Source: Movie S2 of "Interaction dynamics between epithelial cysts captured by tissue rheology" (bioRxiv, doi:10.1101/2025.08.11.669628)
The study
The authors grow pairs of neighbouring MDCK (canine kidney epithelial) cysts, each a fluid-filled lumen enclosed by a single layer of cells, and follow how the two interact. Single cells are trapped in microfabricated cavities 17 µm wide and 15 µm apart, then covered with Matrigel. The authors compare wild-type with E-cadherin knock-out cysts and measure tissue mechanics.

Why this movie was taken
It is a live recording of one wild-type doublet, starting at day 4 after seeding, when the cysts are already in contact. Green is ZO1-mNeonGreen (ZO1 is a tight-junction protein); magenta is H2B-mCherry (nuclei). There is one panel, showing a central slice rather than a projection. The printed clock (days, hours, minutes) runs from 0d00h00m to 2d15h30m over 128 frames, so about 30 min per frame. Scale bar 20 µm.

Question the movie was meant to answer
How do the two lumens and the cell layer between them behave over time in a wild-type doublet, and if anything changes, where and how fast?

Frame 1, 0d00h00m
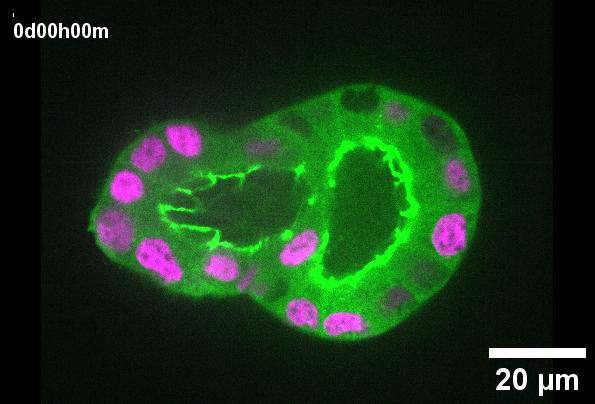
An MDCK cyst is a closed epithelial monolayer whose cells face their apical sides inward and rest their basal sides on matrix. Ion transport draws water into the lumen, tight junctions limit leakage back between cells, and luminal pressure is balanced by cortical tension and cell adhesion. Where two cysts touch, each should contribute a cell layer, back to back, so fusing the lumens would require opening that double barrier and rejoining the junctional network around the gap. The movie tests whether the barrier persists, thins or opens.

At the start, the cysts already share a continuous outer contour with a shallow waist, but two dark lumens remain separate in this plane. ZO1 lines both: as thin, jagged junctional segments in the smaller cyst, and as a thicker, ruffled band in its neighbour, perhaps because more junctions are seen obliquely there. The partition narrows to only a few micrometres, with one obvious labelled nucleus near its lower end and ZO1 mostly as spots on the smaller lumen's side. Its cells are therefore probably stretched flat, and I cannot resolve two layers. Some nuclei appear as dark ovals lacking H2B-mCherry, so reporter expression is uneven and labelled nuclei undercount the cells. One slice cannot exclude a connection elsewhere.

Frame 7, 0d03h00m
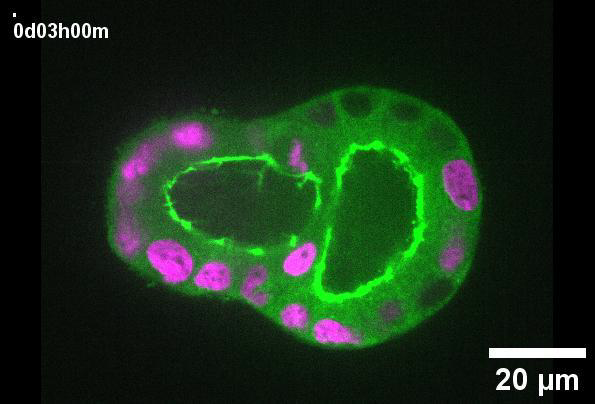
The smaller cyst rounds up its lumen while the barrier to its neighbour holds. Its tapered, deeply folded far end opens into a smooth oval, mostly within the first 90 minutes, while its outer tip retracts by about 4 µm. Fluid entry could unfold the apical membranes, but retraction of the tip suggests that the cells also contract or rearrange; blurring of the end nuclei means that a shift in the imaged plane may contribute. The larger lumen lengthens modestly along the partition, and its ZO1 band becomes less ruffled.

From 1h00, ZO1 lines the upper partition on the smaller lumen's side, opposite the larger lumen's band. This supports two back-to-back apical surfaces, though both lines remain incomplete and I still cannot resolve the basal interface.

Two cells probably enter or complete mitosis. In the larger cyst's lower wall, a weakly labelled nucleus loses its outline and breaks into H2B clumps at 0h30, and two small nuclei lie there at 1h00, though overlapping nuclei could mimic this. Beside the upper partition, a cell bulges into the smaller lumen by 2h30; at 3h00 it contains a compact H2B bar, probably a metaphase plate, although a dying cell remains possible.

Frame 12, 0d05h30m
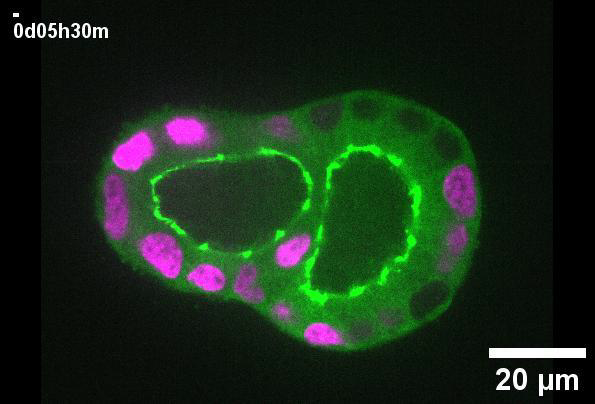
The rounded cell beside the partition has most likely completed mitosis, leaving the barrier intact. At 3h30 its compact H2B bar and apical bulge are gone; a smaller, weaker nucleus lies there beside a notch in ZO1, and by 4h00 the notch has closed and ZO1 runs smoothly across the site. That speed fits exit from metaphase better than death, although I see neither anaphase nor a clear pair of daughters; the faint nucleus on the other side of the notch was already there before the division.

The doublet also lengthens by about 2 µm: the smaller cyst's outer tip moves outward, mostly by 4h00, recovering about half its earlier retraction, while the larger cyst's far side barely moves. The partition shifts the same way, so the smaller lumen is mainly displaced rather than clearly inflated. Cell rearrangement or a pressure difference could cause this.

The smaller lumen's end loses its jagged ZO1 as its nuclei sharpen, while the larger lumen's ZO1 becomes more beaded. Some of this may reflect a changing plane. Opposing ZO1 lines about 3 µm apart still separate the lumens, with no opening visible.

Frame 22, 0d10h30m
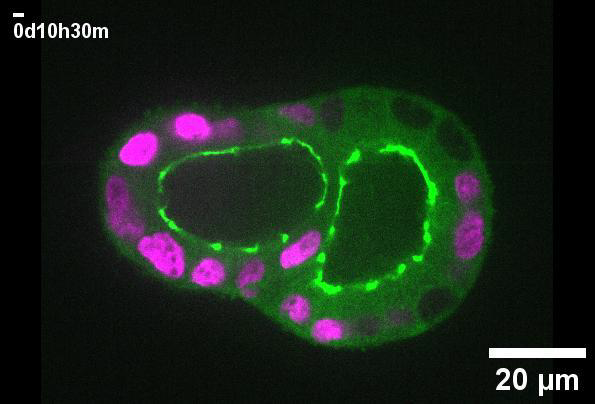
The doublet spends these five hours in near mechanical balance, with its barrier intact. Through the smaller cyst's wall, the brightly labelled nuclei keep the same order, including the kidney-shaped one near the waist, so I see no neighbour exchange or new mitotic figure there. At the larger cyst's far side and lower waist, nuclei sharpen or change apparent size, probably by drifting through the imaged plane.

The partition shifts about 2 to 3 µm toward the larger cyst, partly with the whole doublet and most clearly in the last hour. The smaller lumen becomes slightly taller while its neighbour shortens slightly. This could mean a small pressure advantage in the smaller lumen, but its width fluctuates by nearly as much. The doublet's length varies similarly, so the earlier 2 µm lengthening deserves less weight.

The partition nucleus appears more elongated, suggesting its cell is being stretched. Opposing ZO1 lines remain about 3 µm apart; gaps between their segments expose cytoplasm, probably apical faces between junctions, rather than an opening.

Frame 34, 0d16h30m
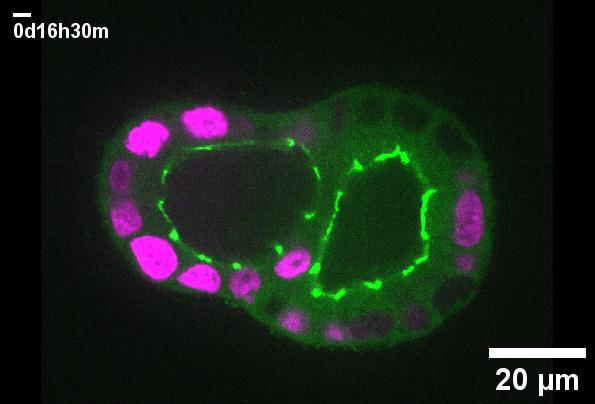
The smaller cyst deepens its lumen while the barrier holds. Its height gains roughly 3 µm in uneven steps, about half by 12h30 and the rest by 16h30; its width barely changes. Fluid entry or flattening of the lower wall could produce this, although drift in the imaged plane also changes the section. The smaller cyst has the larger lumen section here, so my "larger lumen" label, meaning the larger cyst's lumen, was misleading.

The larger cyst's lumen stays smooth until about 14h30, then turns angular, with straighter ZO1 segments meeting at corners. Apical junctions are probably pulling taut there, perhaps because cells tug unevenly or pressure has eased.

The partition thickens slightly, its ZO1 lines ending about 4 to 5 µm apart, and its nucleus becomes shorter and rounder, which weakens my suggestion of progressive stretching. From 13h30, ZO1 on the smaller cyst's side thins to isolated spots low on the partition, but cytoplasm fills the gap. The single elongated nuclear shape at the outer tip resolves into two nuclei by 13h30, probably separating after overlap, since I see no mitotic figure.

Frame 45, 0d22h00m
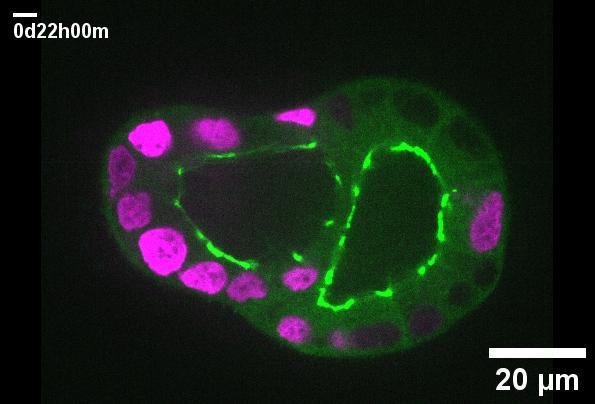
The larger cyst expands outward while its neighbour's outer end holds still. Its far side advances about 3 µm, mainly after 17h30, and its lumen gains about 3 µm in height. By 20h00 the upper ZO1 corners have relaxed into a smooth arc, whereas the lower corner by the partition stays sharp. Fluid entry would fit this uneven rounding, as would local easing of junctional tension; either weakens my suggestion that pressure was falling there.

The partition follows the larger cyst by 3 to 4 µm. In the smaller cyst, the outer lumen edge retreats inward after 20h00 by a similar amount, so the tip cells probably thicken and the lumen shifts more than it grows.

From 17h30 to 19h00, ZO1 spots on the smaller cyst's lower wall become a longer band, while a flattened nucleus appears at the upper waist. Both may reflect structures entering the plane. The barrier remains closed, its ZO1 lines now roughly 4 µm apart.

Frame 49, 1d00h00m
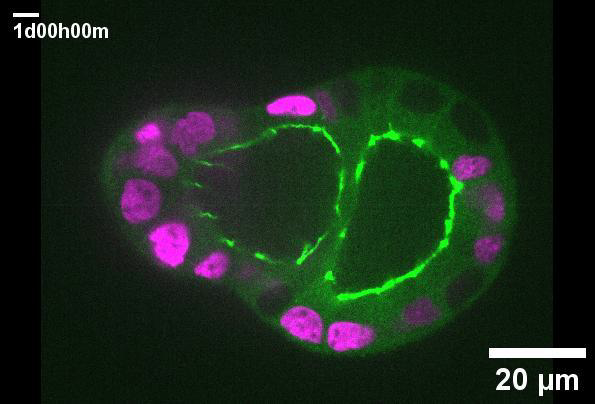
The doublet is essentially quiet until 23h30, with both lumens, the partition and the order of nuclei in the smaller cyst's wall holding steady; only some nuclei at the larger cyst's lower waist fade or brighten, as expected from slow drift.

At 1d00h00, nuclei change shape, vanish or appear around both cysts in one 30-minute step. Cells could hardly rearrange everywhere that fast, so the imaged plane probably jumped, and lumen sizes should not be compared across it. The short, slanted ZO1 streaks at the smaller cyst's outer end are probably junctions on a sloping wall.

This apparently different level still shows two lumens, so the barrier is not confined to the earlier section. ZO1 now lines the smaller cyst's side of the upper partition more continuously. The partition is uneven: about 4 µm between ZO1 lines near the top, perhaps 2 µm midway, then a cytoplasmic wedge below. The middle is its thinnest part, but I see no opening.

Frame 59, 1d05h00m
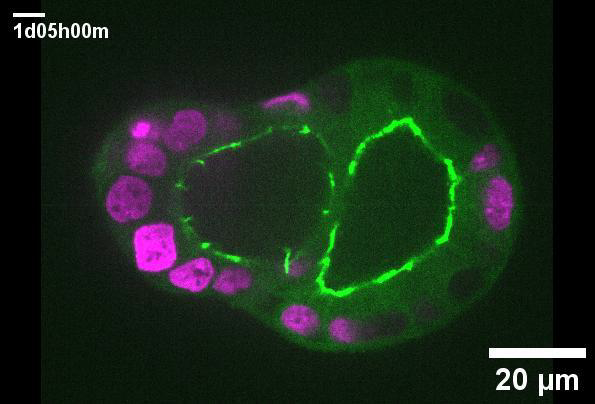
The barrier holds while a cell in the larger cyst's upper wall most likely divides and tugs the apical contour out of round. The cell carries no H2B label, but its nucleus shows as a dark oval until 1d02h30; at 1d03h00 the oval is gone, as if the nuclear envelope had broken down, the cell looks rounded and evenly filled, and its apical face dents the lumen. At 1d03h30 the same stretch of ZO1 is drawn outward into a sharp peak about 5 µm high, probably by cytokinesis; more than half that height is lost by 1d04h00, and faint dark ovals reappear nearby later. Without chromosome label, a changed section remains possible.

By 1d01h30, ZO1 lines the larger cyst's side of the lower partition nearly continuously. Opposite it, the smaller cyst's slanted junction shortens into an upright rod, with a faint nucleus beside it from about 1d02h30. A cell body therefore fills the partition's base, while the middle remains only about 2 µm thick.

The slanted streaks at the smaller cyst's outer end give way to a rounder lumen edge, and its tip ends about 2 µm farther out. Shifting nuclei mean that drift may exaggerate this apparent expansion.

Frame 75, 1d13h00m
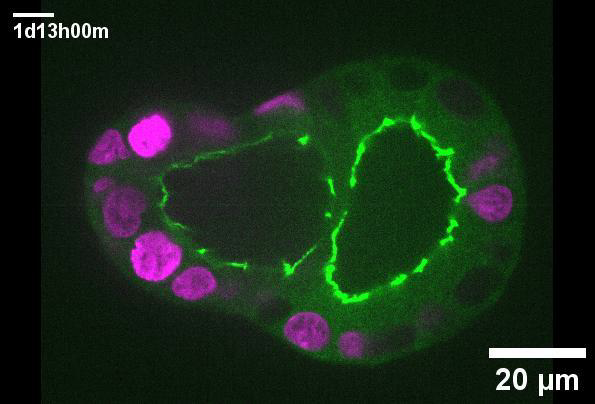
A cell in the larger cyst's far wall divides against the lumen while the barrier stays closed. At 1d08h00 its nucleus has become a ring of separate chromosome clumps and its ZO1-lined apical face bulges into the lumen; at 1d08h30 the chromosomes form a slanted, ragged band touching that face. By 1d09h00 the bulge has gone and one compact mass lies by a sharp outward ZO1 corner, with a fainter one across it; by 1d10h30 both are small smooth nuclei. In flat MDCK layers mitotic cells also round up by about 5 µm with their tight junctions kept (PMC4696517). The corner is probably where cytokinesis draws in the new junction. The earlier upper peak has flattened by 1d07h30, so that pull was local and reversible.

The smaller lumen extends outward about 3 µm, mostly by 1d09h00, slightly more than its tip advances, so the end wall thins in this section. Its nuclei change there too, and a small bright H2B body shows only at 1d08h00, perhaps another mitosis grazed by the plane, so drift contributes.

At the partition's base, the ZO1 rod tilts and lengthens to about 8 to 11 µm, its upper end meeting the partition, probably as a junction stretches or rotates into view. Mid-partition, the two lumens' ZO1 lines lie about 2 µm apart. Cytoplasm still separates the lumens.

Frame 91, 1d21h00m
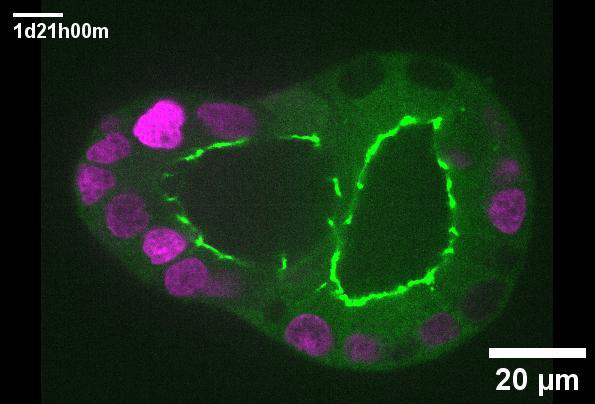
The two cysts' junctions draw together in the middle of the partition, though no opening is visible and both lumens keep their size. Their ZO1 lines touch at 1d15h00 and again around 1d17h30, and otherwise lie only about 1 to 2 µm apart, making a Y whose stem is one thick line. The cysts have probably begun to share junctions there, although lines at slightly different depths could look joined. The rod at the partition's base, whose upper end reaches the same place, shortens to about 3 µm.

A cell in the smaller cyst's lower outer wall divides. Its large, mottled nucleus condenses by 1d17h00, scatters into separate clumps at 1d17h30 and regathers beside the lumen by 1d18h00, ending as a smooth, smaller nucleus. That recovery argues for prometaphase and mitotic exit against death; the sister probably lies outside the plane. In the larger cyst's upper far wall, faint chromatin forms a bent bar at 1d20h30 and two masses about 10 µm apart at 1d21h00, one against the lumen, so that cell is probably in anaphase or telophase.

Near the far ZO1 corner, a nucleus stays tapered until 1d19h30, then rounds as the wall straightens. That outlasts cytokinesis, so sustained apical constriction may help hold the corner. The smaller cyst's tip advances about 3 µm as nuclei drift into view, so growth is uncertain.

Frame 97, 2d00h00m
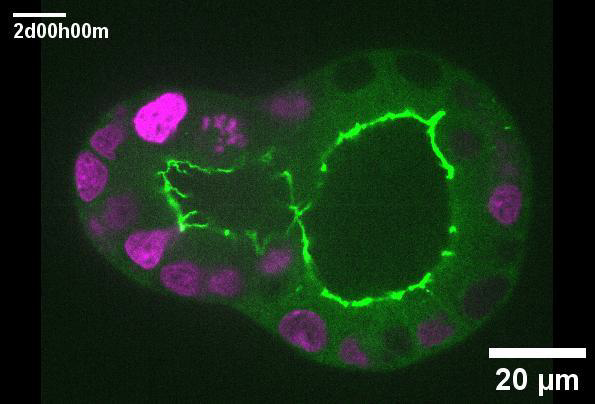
The smaller lumen abruptly loses volume while its neighbour gains it, most likely because fluid has passed between them. In the first 30 minutes the smaller lumen's section shrinks from about 730 to 430 µm², the larger cyst's grows from about 670 to 970 µm², and the partition bows toward the smaller lumen. The change then slows, and is mostly over by 1d22h30. The outer contour barely moves, the sections' combined area is at first almost unchanged, and nearby nuclei remain recognisable, so drift or leakage to the outside fits poorly. Flow toward the larger cyst implies the smaller lumen held the higher pressure. In other MDCK cysts too, one lumen grows while its neighbour shrinks before they fuse (PMC12238380).

Mid-partition, where the two ZO1 lines had already drawn together, they join into one line at 1d21h30 and mostly keep a Y or X shape. The lumens are probably separated there only by a shared junction or a small opening. I see no gap, and the leak may lie outside the plane.

The cell in the larger cyst's upper far wall finishes dividing as the transfer occurs: two nuclei flank an outward ZO1 fork at 1d21h30. A link is possible, but the timing may be chance. ZO1 crumples at the smaller cyst's outer end as its apical surface slackens and its walls thicken. In its upper wall, chromatin breaks into clumps at 2d00h00, probably prometaphase, though apoptosis is possible.

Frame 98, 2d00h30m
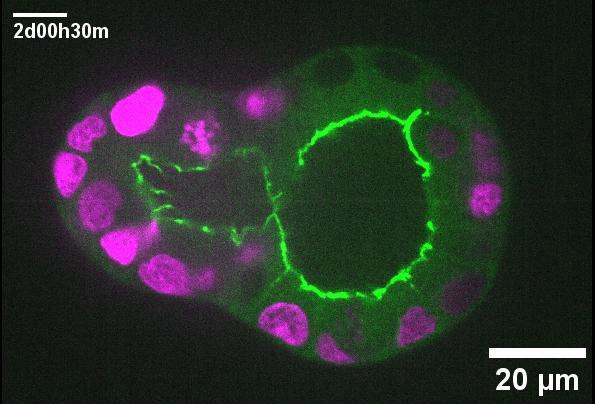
The fluid exchange has essentially paused, and a cell in the smaller cyst's upper wall goes on into mitosis. Its scattered H2B clumps gather within 30 minutes into a tighter, ragged cluster nearer the lumen. Chromosomes congressing in prometaphase, as the cell rounds apically, fit this better than the fragmentation expected in apoptosis, though no metaphase plate has formed. H2B looks brighter almost everywhere after a field shift, so brightness says nothing about condensation.

The X in the partition opens into two branch points about 3 µm apart, joined by one continuous ZO1 line. This strengthens the idea that the cysts share junctions there, with the contact probably lengthening as tension redistributes. I still see no gap. Lower down, a short ZO1 streak beside the partition now runs as a faint line toward the waist, possibly a junction tilting into view.

Both lumens and the doublet's length barely change, consistent with nearly equal pressures. ZO1 at the smaller lumen's outer end breaks into dashes, perhaps because the plane shifted slightly.

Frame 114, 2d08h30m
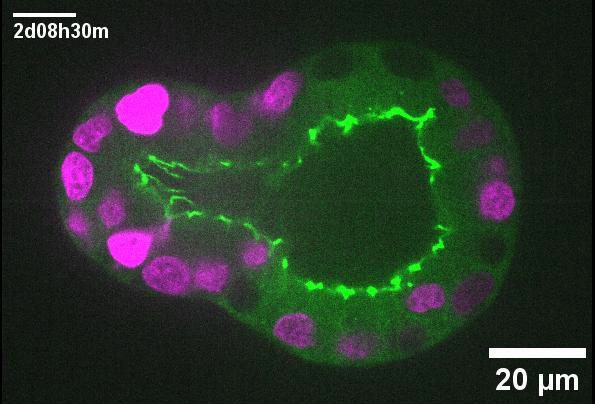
The two lumens now join into one: the partition opens where the cysts had come to share junctions. The ZO1 line weakens at 2d01h00 and by 2d01h30 has parted, leaving ends about 5 µm apart. The gap reaches about 10 µm by 2d02h00 and 16 µm by 2d06h00, then holds. Nuclei around both cysts stay recognisable, so a plane jump is unlikely, though a thin ZO1-free membrane could escape detection. Since fluid apparently moved hours earlier, a hole probably began outside this plane, and junctional tension then drew its rim across it. The doublet's outline and waist barely change, as expected when pressures are already equal.

The mitotic cell in the upper wall divides in the same half hour: its chromosomes are still one ragged cluster against the lumen at 2d01h00, and by 2d01h30 two nuclei flank an upright ZO1 spike, probably the new daughter junction drawn in by the furrow. Its cytokinesis might have helped pull the seal open, though the order cannot be resolved at this interval.

In the larger cyst's lower wall, chromosome clumps at 2d01h30 and 2d02h00 give way at 2d02h30 to a compact, notched H2B mass in a cell bulging into the lumen beneath an arc of ZO1. The bulge subsides by 2d03h30 and one nucleus remains, so this cell also probably divided, with its sister outside the plane.

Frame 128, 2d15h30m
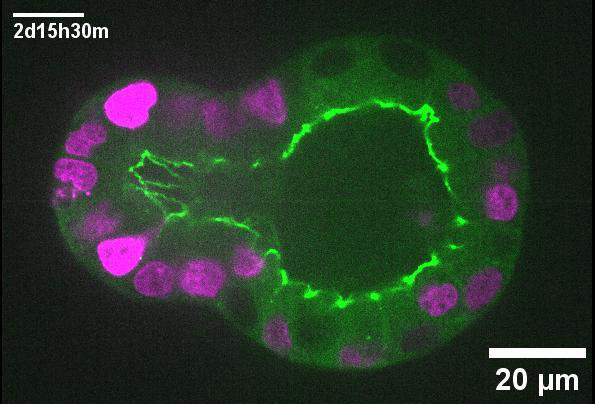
The joined lumen stays open to the end of the movie, so the fusion looks stable, at least in this plane. The mouth stays near 17 µm until 2d14h30. In the last hour the wider chamber gains about 4 µm in width and height as its far wall thins, and the mouth reaches nearly 20 µm. Fluid entry would fit, although a changed section may contribute. The waist persists and ZO1 at the narrow end remains crumpled. Because connected fluid should equalise pressure, this asymmetry probably reflects differences in wall tension and cell arrangement.

In the narrow end's lower wall, a cell divides: by 2d12h00 ragged chromosomes sit against the lumen and the ZO1-lined end is displaced inward about 7 µm, recovering by 2d13h00. Compact chromatin then gives way to a smooth nucleus by 2d14h30; I see no clear anaphase. Beside it, bright round H2B bodies appear basally from 2d12h00 and end as fragments against the tip nucleus, probably an apoptotic cell, perhaps being engulfed by a neighbour. Neither event visibly opens the outer wall.

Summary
MDCK cysts pump fluid into a sealed lumen, balancing its pressure against wall tension and adhesion. Here two cysts share an outer contour, but their lumens stay separate for almost two days. Opposing ZO1 lines mark a barrier that shifts and is only about 2 µm thick midway by 1d00h00m. Meanwhile cells in both cysts divide against the lumens, bulging inward and then leaving outward ZO1 corners, without visibly opening it. From 1d15h00m the two lumens' ZO1 lines lie within about 2 µm of each other mid-partition, touching at times.

Between 1d21h00m and 1d21h30m the smaller cyst's lumen section shrinks from about 730 to 430 µm² as its neighbour's grows from about 670 to 970 µm², most likely because fluid passes between them. The ZO1 lines now form a joined Y or X, which becomes two branch points linked by one line at 2d00h30m. By 2d01h30m that line has parted and the lumens appear joined. The mouth widens from about 5 to 16 µm by 2d06h00m and stays open. The outer waist persists to 2d15h30m, so the lumens fuse without the doublet rounding into a sphere.

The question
The lumens stay separate, then fuse, and the partition opens mid-height, where it was thinnest. The movie answers this clearly for the imaged section, but only partly for mechanism. Frames 0d00h00m to 1d21h00m show a persistent barrier whose junctions converge from 1d15h00m, 1d21h30m to 2d00h30m show apparent fluid transfer and lasting junction joining, and 2d01h30m to 2d06h00m show opening. The last frame shows one continuous lumen. Volume shifts within about 30 minutes, the gap appears within 30 minutes of 2d01h00m, and widening takes roughly four and a half more hours. One slice cannot locate the first leak, and neither membrane nor basal matrix is labelled, so how the double layer cleared is unseen.

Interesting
Fluid seems to pass about 4 hours before the gap appears. A small hole outside the plane, with the smaller lumen at higher pressure, would explain this. Other MDCK cysts also show one lumen growing as its neighbour shrinks before fusion, and luminal pressure is thought to drive it (PMC12238380). I am moderately sure; volumetric imaging with dye injected into one lumen would test it.

The cysts seem to share junctions before the barrier opens, first touching about six hours before the fluid shift. Cells from both cysts may rearrange into one network, leaving a thin, tense seal. I am moderately sure of joining, but unsure of its cause. Membrane, podocalyxin and laminin markers would show whether basal surfaces separate first, and laser cuts would reveal tension.

Both steps coincide with a division. A cell in the larger cyst's far wall splits as the fluid shifts, and one in the smaller cyst's upper wall, near the partition, splits in the half hour when the gap appears. Cytokinesis could tug the seal open, but divisions are frequent here and earlier ones left the barrier intact, so this is weak evidence. Comparing division and opening times across many doublets, with and without cell-cycle arrest, would test it.

